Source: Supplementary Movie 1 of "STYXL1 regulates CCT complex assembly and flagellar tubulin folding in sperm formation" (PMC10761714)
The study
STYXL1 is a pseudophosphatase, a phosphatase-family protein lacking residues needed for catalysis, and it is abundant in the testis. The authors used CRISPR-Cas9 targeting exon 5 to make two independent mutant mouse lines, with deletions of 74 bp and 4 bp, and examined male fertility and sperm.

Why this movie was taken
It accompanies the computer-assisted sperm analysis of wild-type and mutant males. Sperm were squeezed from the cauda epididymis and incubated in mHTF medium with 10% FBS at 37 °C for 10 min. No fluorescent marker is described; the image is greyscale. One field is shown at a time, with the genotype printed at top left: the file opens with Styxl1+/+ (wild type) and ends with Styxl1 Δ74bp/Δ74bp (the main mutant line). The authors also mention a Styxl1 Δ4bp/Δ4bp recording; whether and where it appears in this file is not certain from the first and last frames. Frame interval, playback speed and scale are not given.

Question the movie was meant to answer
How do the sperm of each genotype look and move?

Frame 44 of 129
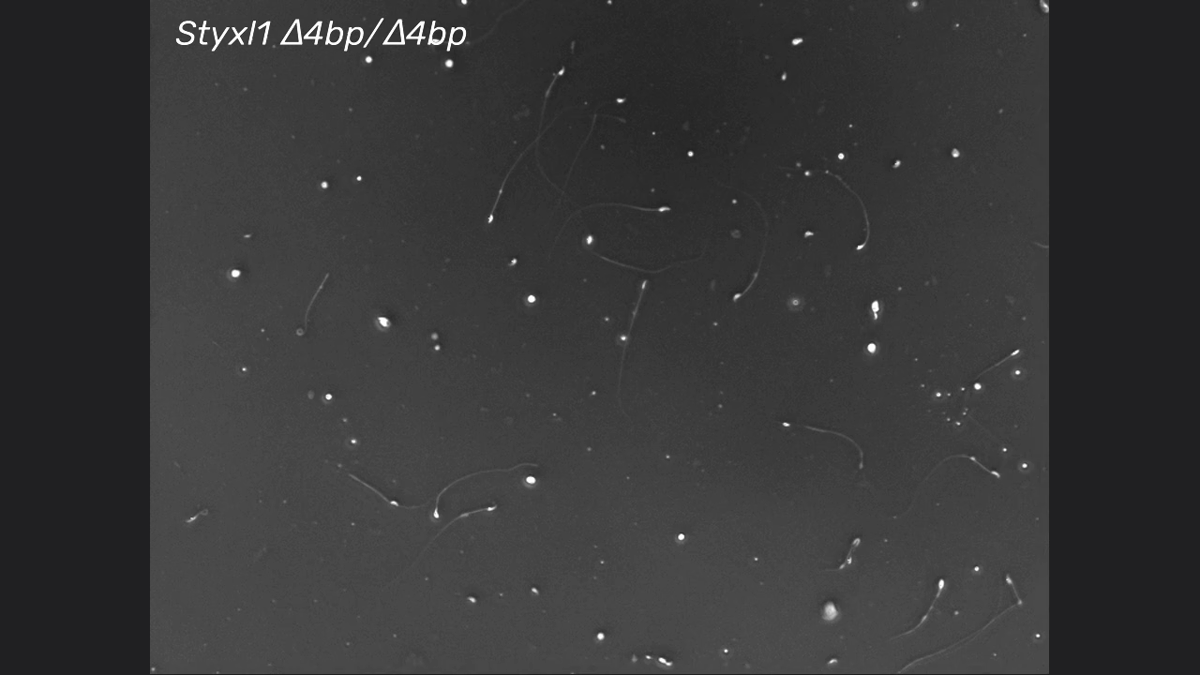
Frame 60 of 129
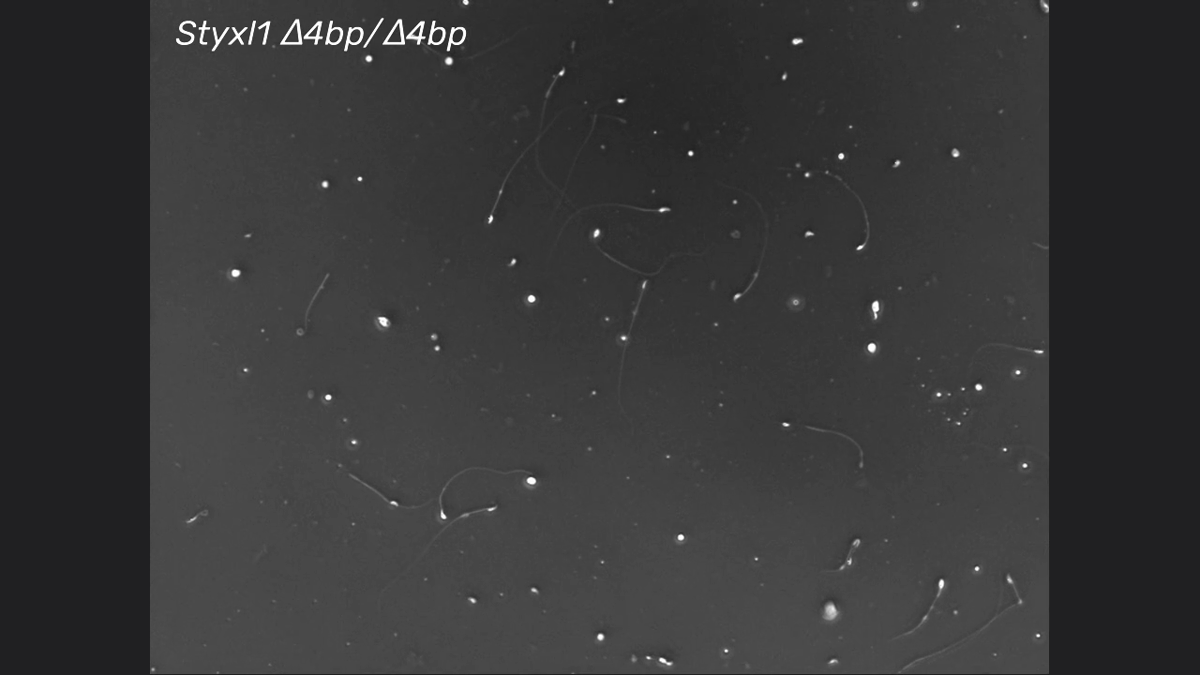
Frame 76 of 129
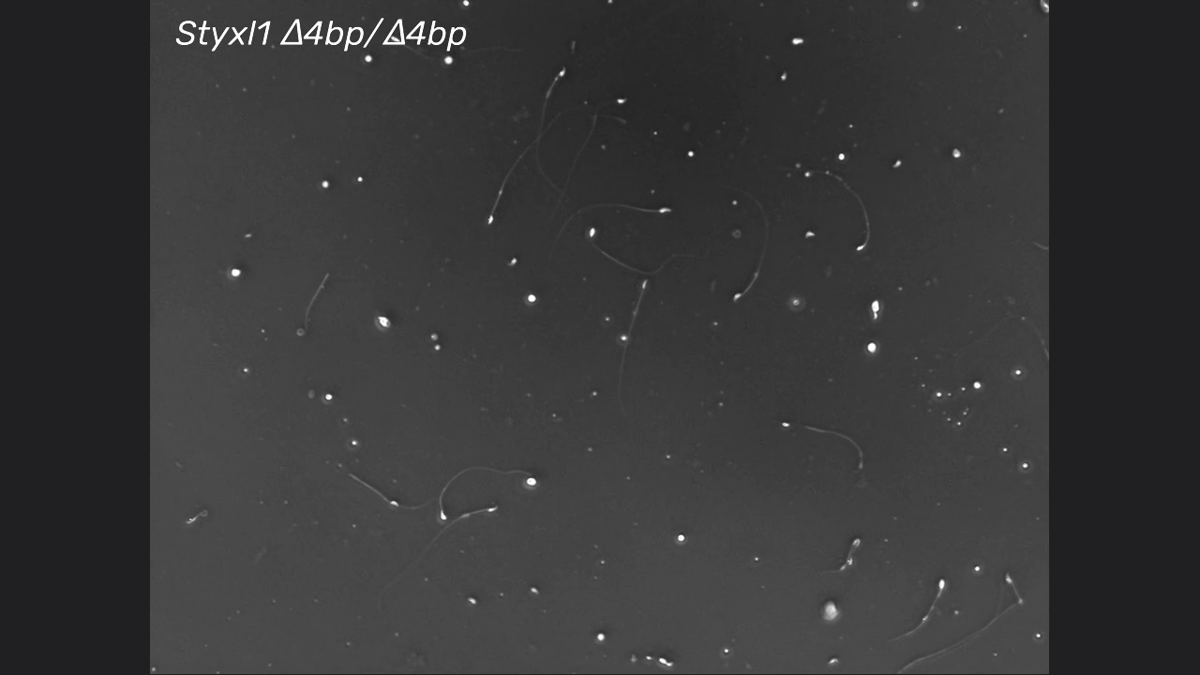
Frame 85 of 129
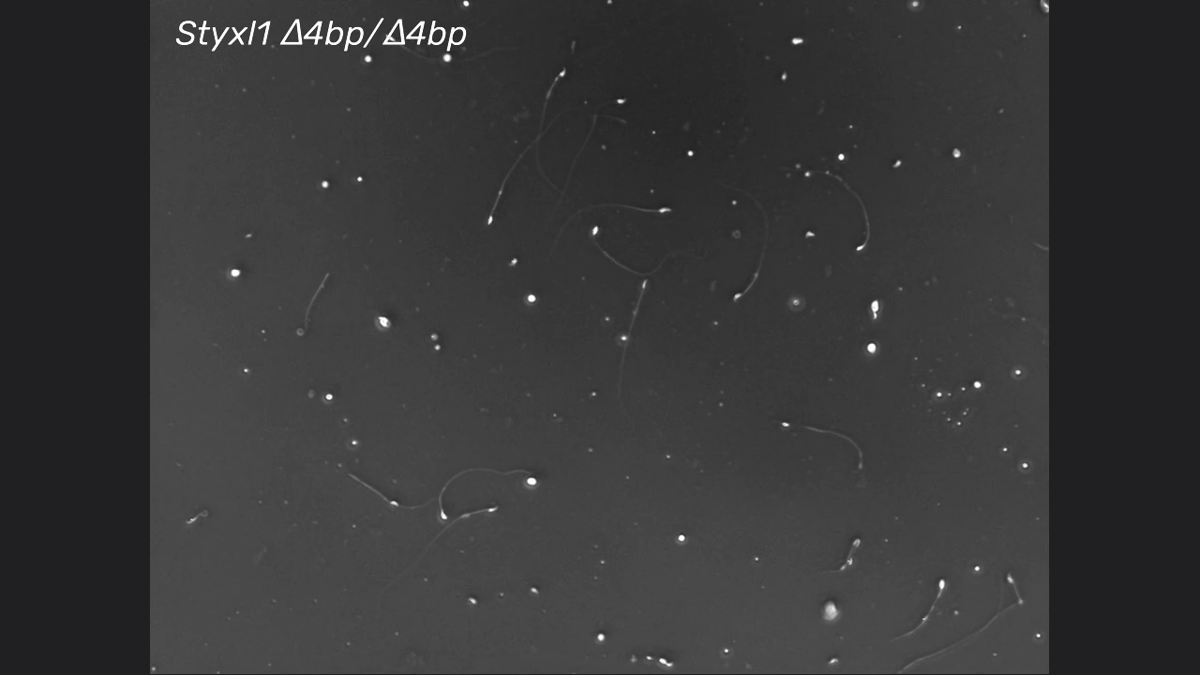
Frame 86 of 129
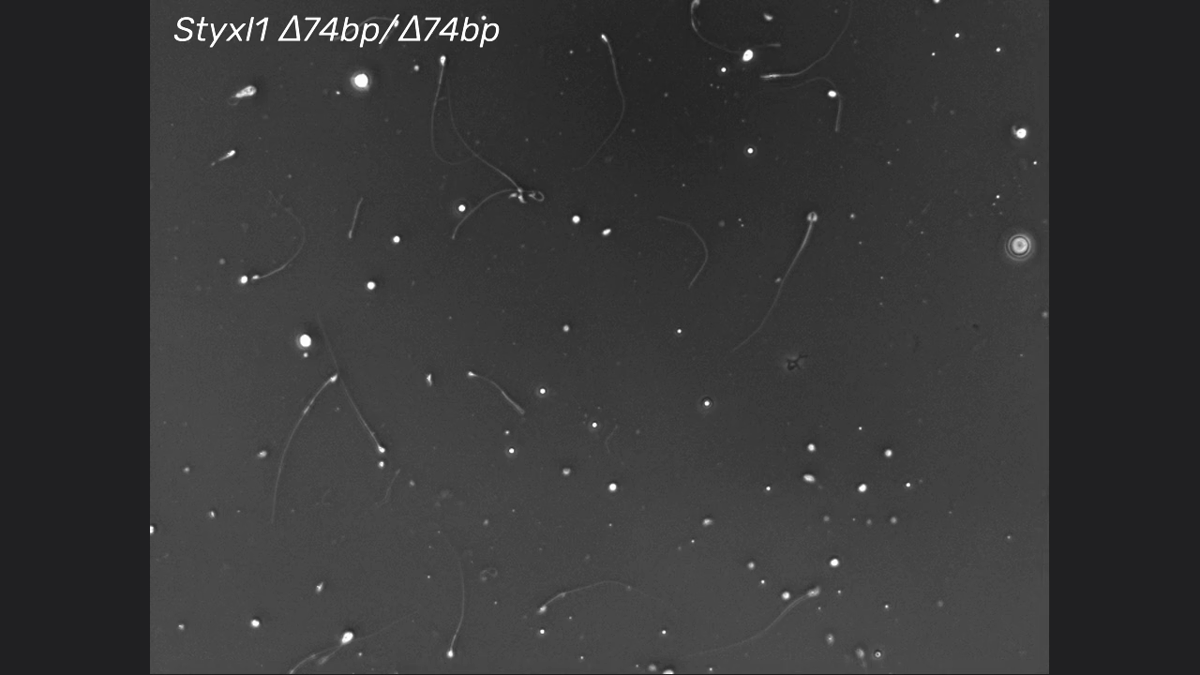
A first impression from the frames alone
Nearly all-or-none flagellar activity: rigid, curved long tails alongside working motors in one genotype. Most mutant tails hold the same curve through a whole segment, yet a few Δ4bp cells travel and a Δ74bp cell near the top edge repeatedly reverses its midpiece bend. All share one field and medium, so the medium alone does not explain the arrest. A simple slowing of every motor would predict weak oscillation in most cells. This pattern instead suggests a threshold, for instance how complete each axoneme is, or a dead and a live subpopulation. Curved arrest could be ATP-free rigor, locked structure or attachment to the glass.

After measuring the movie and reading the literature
Most mutant sperm tails still, few move unevenly
In one filmed field from each of two mouse lines lacking Styxl1, 23 of 35 sperm tails are motionless and 9 clearly move, from feeble shifting to real swimming; the still and moving groups look separate, but why is untested and the paper already reports the low motility.

The tests that would explain the arrest cannot be run on this film: there is no viability dye, no ATP reactivation and no electron microscopy of the same cells. What can be tested is how many tails move, and by how much.

The file shows one field each of wild type, Δ4bp and Δ74bp, separated by hard cuts. The mutant fields are steady to about 0.6 pixel. Of 35 mutant tails, 23 are inert, 3 borderline and 9 clearly moving. Three of the moving cells travelled too far to trace and are counted by eye. An artificial 0.6 pixel tip oscillation is recovered in four inert tails, so larger slow beating would have been seen; smaller or aliased beats might not.

The first reader called this nearly all-or-none. I first judged it graded, and a further test spoke against me. Across 32 traced tails no amplitude falls between 0.32 and 0.88 pixel, and two groups fit better than one. So in these two fields an inert and a moving group are supported, though only six traced tails form the moving group and noise sets the lower end. What is not supported is the idea that the moving group simply works. One Δ74bp cell reverses its bend over and over, another mostly creeps and swings once, and four tails shift weakly or irregularly. Two of those, p and K, could be passive. The inert tails also include straight ones and fragments, so a held curve is not their common mark.

Cause is open. The paper shows missing central pairs and disordered axonemes, enough to paralyse a flagellum. Death would give the same gap. Other mutants warn that sperm that do not progress may still be alive: one human study lists 65-75% live sperm in samples with 0-1% progressive motility. Glass attachment is a weak general cause, since held wild-type cells still swing. Rigor cannot be read from a fixed shape.

The paper reports the population result, motility near 15-17% in both lines (my reading of bars); my 9 of 35 is of the same order. It does not plot movement per tail. Mixed immotile and slow sperm under one genotype are known in RSPH1-mutant men, and partial axoneme damage within a null in Tektip1 mice. What remains is a small count and an amplitude gap in two fields: real, expected and of limited interest. A threshold in axoneme completeness is possible and untested.

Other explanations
1) Dead versus live cells as main cause. For: the amplitude gap, debris, fragments. Against: nothing decisive; weak movers need a further cause. Untested. About 0.25. 
2) Threshold in axoneme completeness. For: gap and two-group fit. Against: movers range from weak to vigorous; a noise floor plus 6 movers can make a gap; dead/live gives the same gap. Untested. About 0.25; overlaps the best explanation. 
3) Attachment to glass as main cause. For: some inert cells touch cells or debris. Against: held WT cells still pivot or beat. Not tested in mutants. About 0.1. 
4) ATP-free rigor or locked structure. A held curve cannot show it, and straight inert tails exist. Untested. About 0.1. 
5) Weak movement is passive. For: p and K are slow and smooth, K's tip meets debris and b crosses a. Against: most debris and inert neighbours stay near 0.1-0.2 px; D and q lurch by several pixels. About 0.3 for p and K, less for D, q, a. If p and K are passive, movers fall to 7 of 35. 
6) Continuous spread of amplitudes. A check counts against it; the borderline cells and sub-0.3 px blindness keep it at about 0.3. 
7) Drift, splices or codec as cause of the split: excluded. 
These are overlapping statements and need not sum to 1.

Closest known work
Nearest: PMC9981940 (opened by passages). RSPH1-mutant men show immotile and dysmotile sperm, non-progressive or slowly progressive. It also tabulates vitality; some columns give 0-1% progressive motility with 65-75% live sperm, so non-progressive sperm need not be dead (columns not matched to genes by me; progressive is not total motility). Same: mixed movement under one genotype. Differs: human, other genes. Left as new: only the per-tail count and amplitude gap in two Styxl1 fields. 
PMC10761714 (source, opened): same cells, population motility only. 
PMC10917850 (opened by passages): Tektip1-null mice, progressive ~16% against ~45%, abnormal axonemes ~42% against ~12%; partial damage within a null; milder. 
PMC7444823 (opened by passages): Cfap97d1-null, doublet heterogeneity and stalling; percentage motile unchanged. 
PMC7256033 (opened by passages): review; rigid/immotile sperm with HYDIN, central-pair loss in MMAF. 
PMC9126596 (opened by passages): Tulp2-null, impaired motility, outer dense fibre defect. 
PMC7909641 (opened by passages): dynein preassembly mutants, immotile sperm.

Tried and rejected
My first conclusion that amplitudes are graded with no split: withdrawn after a check. 'Inert versus normally working': rejected, because most movers are weak or irregular. Splices, drift and codec: rejected. Measurement blindness: tested by injection. WT amplitude benchmark: unreliable because swimmers cross the traces. Beat frequency: not usable, since the frame interval is unknown and e is close to the sampling limit. Viability, ATP reactivation, structure per cell and attachment in mutants: cannot be tested. Literature searches found no per-cell Styxl1 analysis.

